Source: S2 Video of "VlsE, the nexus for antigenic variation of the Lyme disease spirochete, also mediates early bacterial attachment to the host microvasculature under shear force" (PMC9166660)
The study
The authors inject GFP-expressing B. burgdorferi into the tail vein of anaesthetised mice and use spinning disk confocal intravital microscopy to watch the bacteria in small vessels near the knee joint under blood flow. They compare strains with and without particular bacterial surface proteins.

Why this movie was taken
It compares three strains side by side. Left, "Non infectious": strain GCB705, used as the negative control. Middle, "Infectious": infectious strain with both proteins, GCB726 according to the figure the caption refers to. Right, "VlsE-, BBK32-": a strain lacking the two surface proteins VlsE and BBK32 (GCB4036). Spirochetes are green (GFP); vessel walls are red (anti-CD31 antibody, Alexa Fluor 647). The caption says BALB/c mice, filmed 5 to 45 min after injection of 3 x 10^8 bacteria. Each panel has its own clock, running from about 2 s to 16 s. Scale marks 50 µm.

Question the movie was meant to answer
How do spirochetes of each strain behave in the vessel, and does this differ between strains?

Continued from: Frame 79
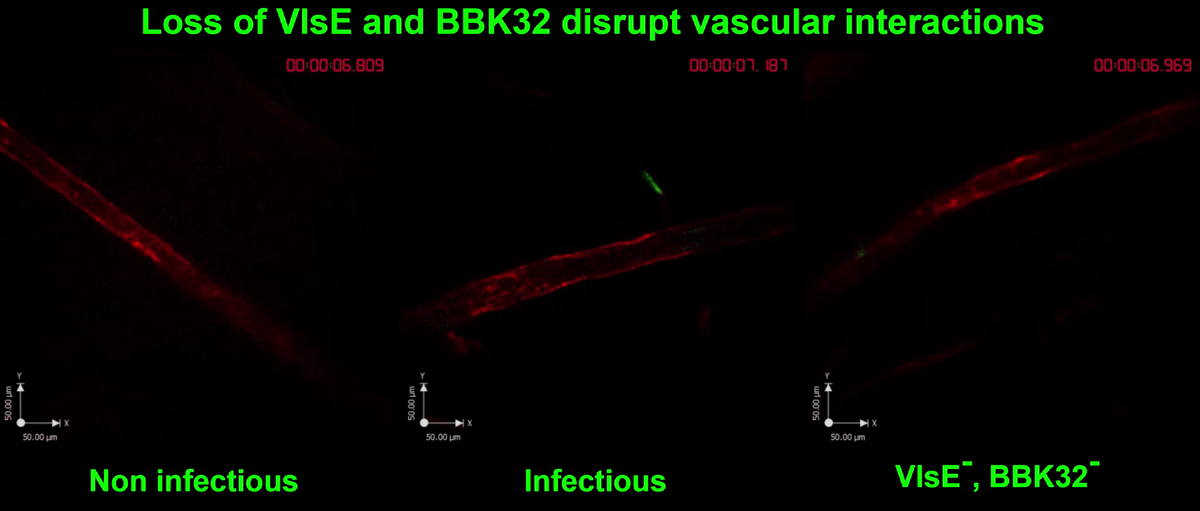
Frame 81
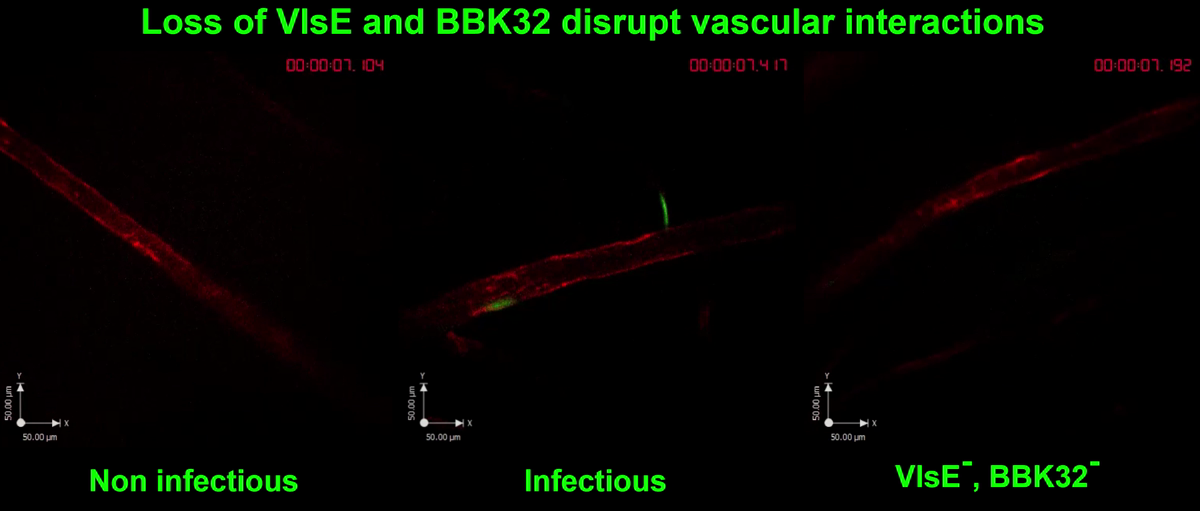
Infectious spirochetes are still arriving through the tributary. The GFP there advances about 40 µm in 0.23 s, roughly 180 µm/s, and changes from straight to gently curved as it reaches the junction. This steering along the branch supports inflow into the venule rather than free movement through tissue. At about 40 µm long, the signal is probably two or more cells in file, or an elongated dividing cell, because smear alone would need a long exposure at this speed.

In the main vessel, a broad, blurred patch of GFP about 35 µm long appears beside the lower CD31-marked endothelium. It was absent 0.23 s earlier, so it could be cells flowing close to the wall or the first moment of a contact; one exposure cannot tell.

The double mutant covers about 25 µm in 0.11 s, roughly 230 µm/s. This supports my earlier match, and the cell then disappears near the vessel's dim end, probably carried on or out of focus. The non-infectious vessel shows no distinct cell.

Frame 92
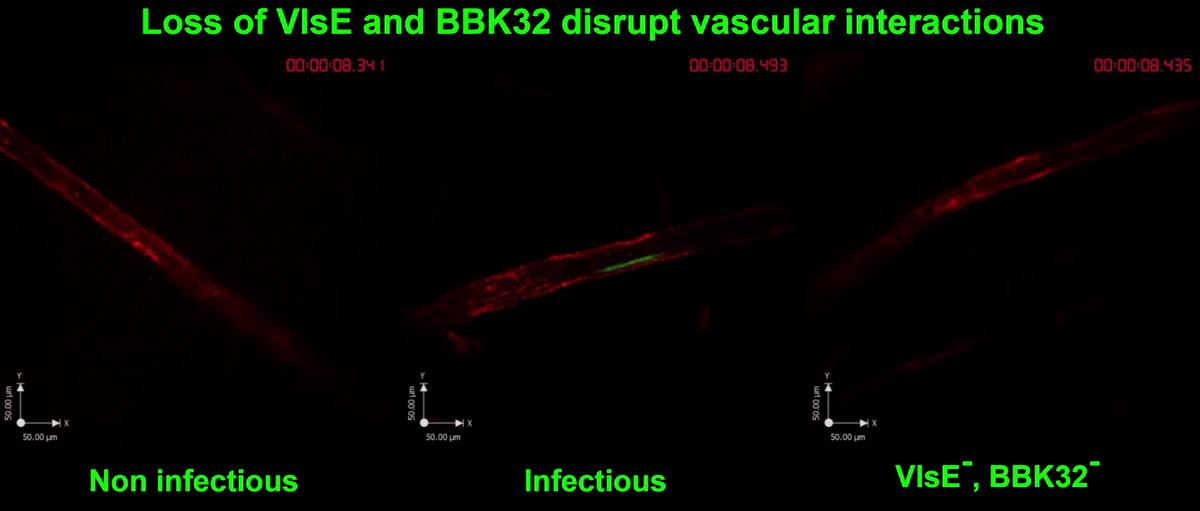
Infectious spirochetes reach the main stream from both sides, and none holds on to the wall. In the tributary, the elongated GFP slows to very roughly 100 µm/s and bends sharply at the junction, its leading end swept downstream. Merging streams alone could bend such a flexible cell, though a momentary bond is possible. About 0.11 s later that branch is empty, and dim GFP just downstream along the upper endothelium is probably the same material. At 7.59-7.70 s another spirochete travels up a second small CD31-marked vessel toward the lower wall, at about 550 µm/s if it is one cell, so this is probably a second inflowing branch.

The broad patch beside the lower wall, which I left open as a possible contact, was in passage: it runs along that wall at about 400-550 µm/s if the match is right. By 8.49 s a streak about 80 µm long lies near the same wall. If it is the faint GFP seen upstream 0.11 s earlier, it moved at about 1 mm/s, so motion smear probably explains its length.

The non-infectious and VlsE-, BBK32- vessels show no distinct cell for another 1.2 s. Since infectious cells also pass without arresting, more visible GFP does not by itself mean more adhesion.

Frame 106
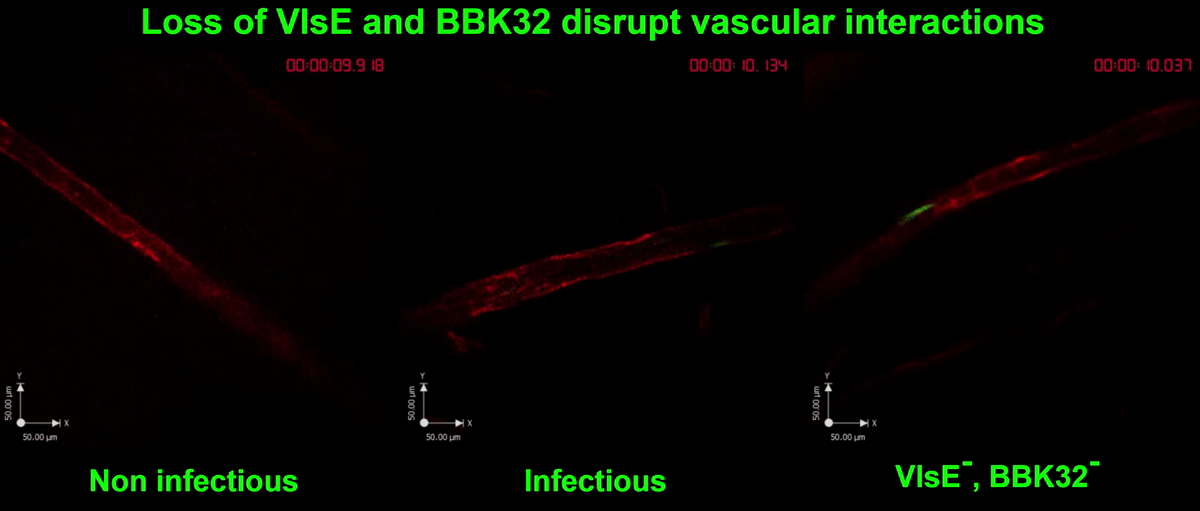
An infectious spirochete stalls briefly near the upper endothelium. A sharp, wavy cell about 20 µm long lies there at 9.46 s and is still in place at 9.57 s, shifting only 2-3 µm, all of it across the vessel; it has left by 9.68 s. A short tether could hold it. No other spirochete is in view at the time, so a momentary pause in flow cannot be excluded.

The second inflowing branch outside the lower wall carries GFP again at 9.97 s, and by 10.13 s a faint cell lies along the main vessel's lower wall just downstream, perhaps the same one.

A second double-mutant spirochete passes most of its visible vessel without pausing, and faster than the one before. If it is one cell, it covers about 160 µm in 0.40 s, then 115 µm in 0.22 s: roughly 400, then 525 µm/s. It travels close to the upper CD31-marked endothelium, so nearness to the wall did not slow it. That fits weak bonding without VlsE and BBK32, but faster blood would do the same, and infectious cells also reach such speeds. Its length of about 35-45 µm probably includes motion smear.

The non-infectious vessel shows no distinct cell.

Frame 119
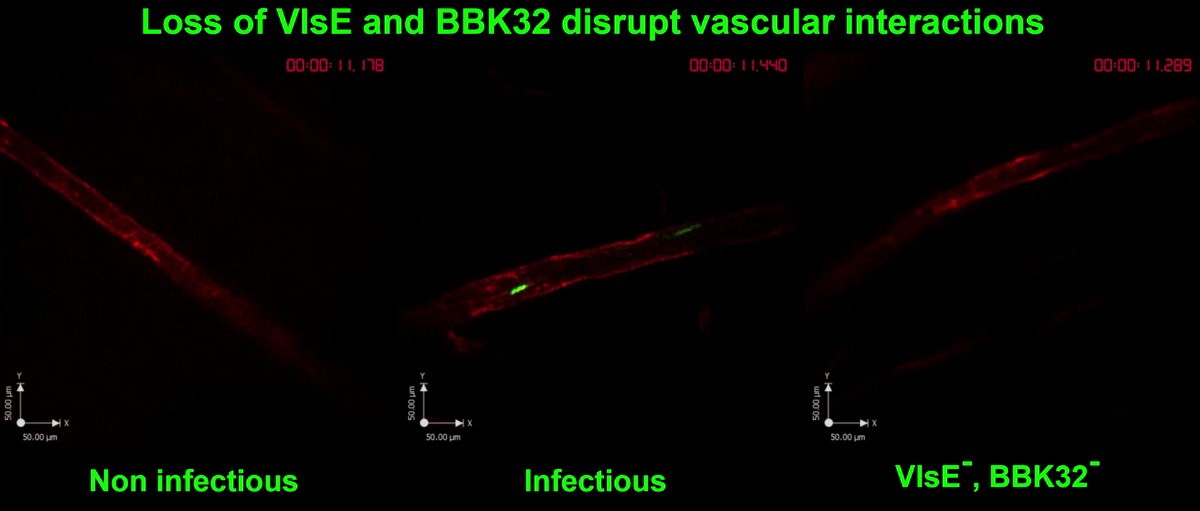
A dim infectious spirochete may be dragging along the endothelium. From 10.13 s a weak GFP patch creeps only about 18 µm in 0.91 s, roughly 20 µm/s, while brighter cells pass at 500-560 µm/s. It lies over mottled CD31 inside the vessel outline, so it is probably at the wall above or below the focal plane. In skin venules, dragging cells took 3-20 s to travel 100 µm (PMC2542414), and this pace falls in that range. A chain of separate out-of-focus cells is possible but would have to keep the same slow order.

Two brighter spirochetes almost stop together between 11.33 and 11.44 s, one in the lower half of the lumen and one beside the upper wall near the tributary, each shifting only about 5-10 µm, mostly across the vessel. Simultaneous slowing at distant sites suggests a dip in flow; two tethers are possible but less likely. Another cell, well inside the lumen, had slowed to about 50 µm/s by 11.04 s and broadened as if tumbling.

The second double mutant leaves through the dim end of its vessel without pausing, at about 590 µm/s and then more slowly. The non-infectious vessel still shows no distinct cell.

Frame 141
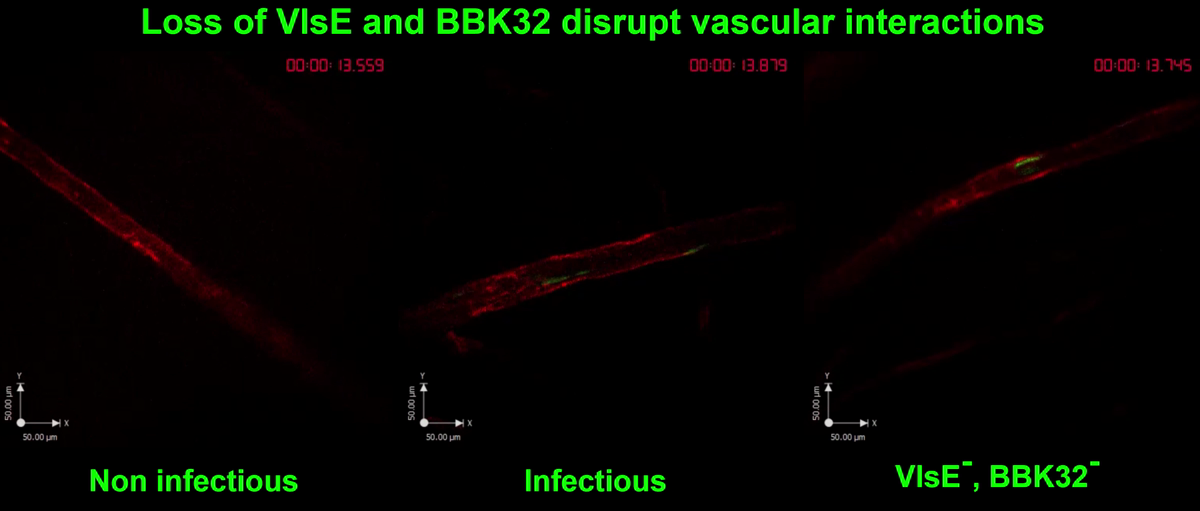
An infectious spirochete appears to hold still against flow at the downstream end of its vessel. From 12.51 to 12.90 s it stays within about 2 µm in four successive exposures, while a streak about 65 µm long runs up the lumen toward it at roughly 900 µm/s. A general dip in flow cannot explain that, so a short tether is likely; the edge of view cuts the cell off, and it lies in midlumen, so any bond would be to endothelium above or below focus. By 13.07 s it has gone. The two cells that slowed together have also left.

Other infectious cells run along the lower CD31-marked wall without stopping. One reaches a point near the second branch by 12.90 s at about 350 µm/s, and another reaches it at 13.88 s after covering about 140 µm in 0.28 s. In the second branch, GFP moves toward the main vessel at about 400 µm/s, supporting inflow.

A third double mutant enters its vessel at 13.27 s and reaches the upper endothelium by 13.75 s, at about 530 µm/s, with a dimmer part or second cell in the lumen. It shows no slowing. Another passes in a faint neighbouring vessel at 370-450 µm/s. The non-infectious vessel shows no distinct cell.

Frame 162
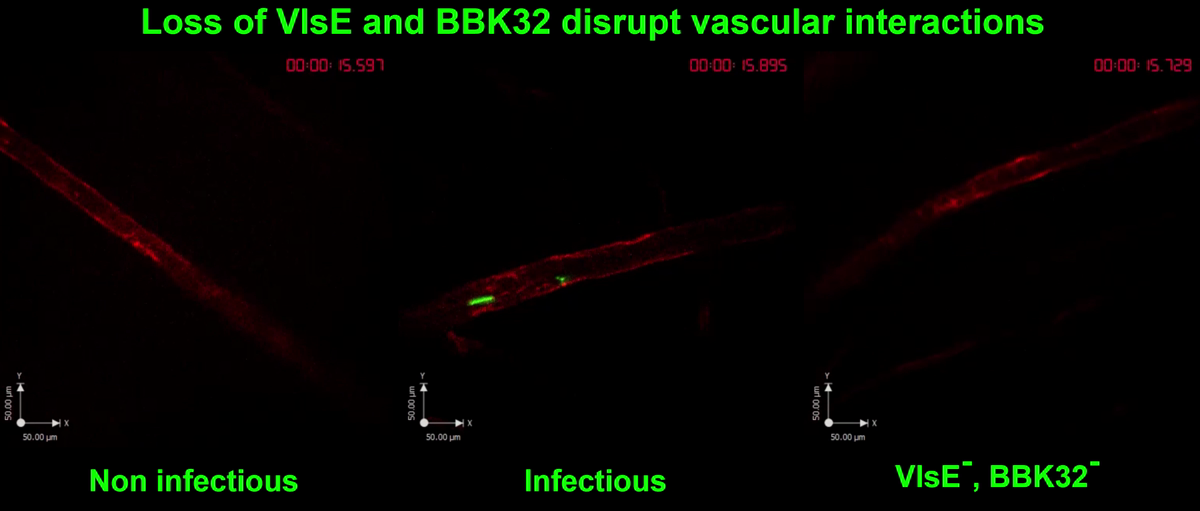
An infectious spirochete holds against the stream for at least half a second. It arrives from upstream, slows to about 190 µm/s, then drifts only about 7 µm between 14.16 and 14.66 s, near the lower endothelium just upstream of the second branch. Dimmer cells pass it meanwhile at roughly 330-450 µm/s, so a general dip in flow cannot explain the stop. A short-lived adhesin tether is the best reading, although a pocket of slow blood where streams merge could help. It has left by 14.94 s.

Later, one cell near the vessel's upstream end slows from about 270 to 120 µm/s, tumbling on the way, and becomes compact near the lower wall at 15.90 s. Behind it, another barely moves between 15.73 and 15.90 s.

The double mutants do not hold. The one at the upper wall at 13.75 s moves on at 390-450 µm/s, and a fourth crosses at about 380-450 µm/s before leaving view by 14.67 s.

No non-infectious cell is ever distinct. Infectious cells are seen far more often and give the clearest stops, which fits an adhesive role for VlsE and BBK32. Cell number, focus and flow in these single vessels could also explain the difference.

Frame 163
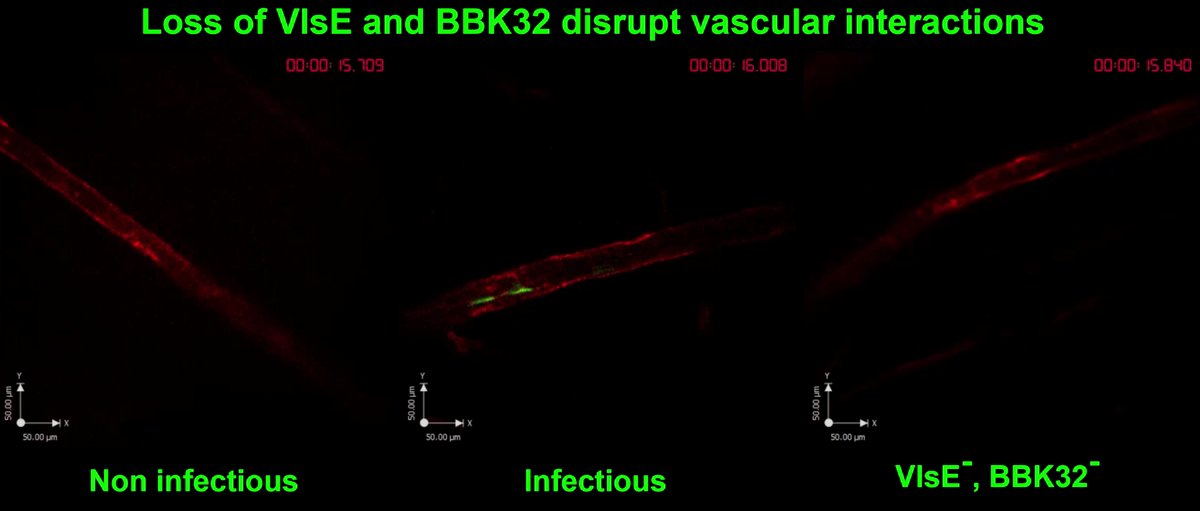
An infectious spirochete may stall near the upstream end of its vessel while its neighbour is carried on. The compact cell leaves the lower endothelium and, if it is the dim signal further downstream, advances about 50 µm in 0.11 s, roughly 440 µm/s. Any contact that folded it was therefore brief, and tumbling fits too. GFP at the upstream site stays within about 3-5 µm of its previous position, extending a pause of about 0.28 s in all.

The stalled GFP lies beside a thin CD31 line inside the vessel outline, probably endothelium just above or below the focal plane, so a short adhesin tether is plausible. However, it is now dimmer, and a new signal lies about 50 µm downstream of it. That is the same step the compact cell made, so the original may have moved on with the flow and been replaced by another arriving at the same spot. Alternatively, two overlapping cells have parted, one released and one still held.

The non-infectious and VlsE-, BBK32- vessels show no distinct cell. The recording ends too soon to call this arrest, so it supports, but does not prove, a strain difference in adhesion.

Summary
Blood carries the spirochetes through small, probably venular, vessels; to leave the blood, they must bond to endothelium against flow. Infectious spirochetes pass throughout the recording, from 0 to 16 s, often beside the CD31-marked wall. Early wall cells travel at about 100-270 µm/s and midstream cells at about 300 µm/s, as layered flow predicts. Flow is uneven: distant cells slow together near 2.1-2.2 and 11.4 s and speed up together at 3.4-3.8 s. More cells enter through two side branches. Against this background a few infectious cells hold while others pass: one at the downstream end (12.5-12.9 s) and one near the lower wall (14.16-14.66 s). A dim one creeps at about 20 µm/s (10.1-11.0 s). Weaker candidates come at 1.43, 9.5 and 15.7-16.0 s. All brighter ones release within a second.

Four double-mutant cells cross their vessel. The first moves unevenly at about 50 µm/s between 3 and 4.8 s, then runs on at 140-210 µm/s; the other three cross at about 380-590 µm/s. No distinct non-infectious cell appears.

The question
The movie answers this partly. GFP shows in the infectious vessel in about 80 of 87 exposures, against about 33 of 86 for the double mutant and none of 86 for the non-infectious strain. Only infectious cells hold while others pass at the same moment. This fits weaker vascular interaction without VlsE and BBK32, although one mutant moved slowly near 4.3 s. In a companion movie from this study, adding VlsE alone to a gain-of-function strain leaves cells fixed on the wall for much of 30 s, with none seen without it. However, more visible cells do not mean more adhesion: circulating number, focus and flow could differ between these single vessels. An earlier high-passage non-infectious strain was rapidly cleared from blood (PMC4686178), so its absence here need not mean free passage. Losing both proteins together also cannot show what each contributes. The on-screen title states a stronger conclusion than these 16 s support alone.

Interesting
1. A double-mutant cell nearly stopped and bent across the lumen at about 4.0-4.8 s, then ran on. Another adhesin may form short bonds. Confidence is low, because slow flow or tumbling fits too. Co-injected beads would report local flow, and deleting further adhesins would test the bond.

2. An infectious cell held for at least 0.5 s just upstream of the second inflowing branch while others passed. Merging streams may create slow zones that favour contact. Confidence in the stop is fairly high, in the role of the branch low; mapping dwell times against bead-measured flow at many junctions, with infectious and mutant strains, would test it.

3. Infectious GFP often spans 35-75 µm, longer than one typical spirochete (4.07, 5.04, 7.19 s). Cells may travel in file, clump or be dividing, and clumping could alter wall contact. Motion smear probably explains many streaks, but less easily the slow tributary signal, so confidence is low. Shorter exposures and mixed injections of two differently labelled populations would separate these.

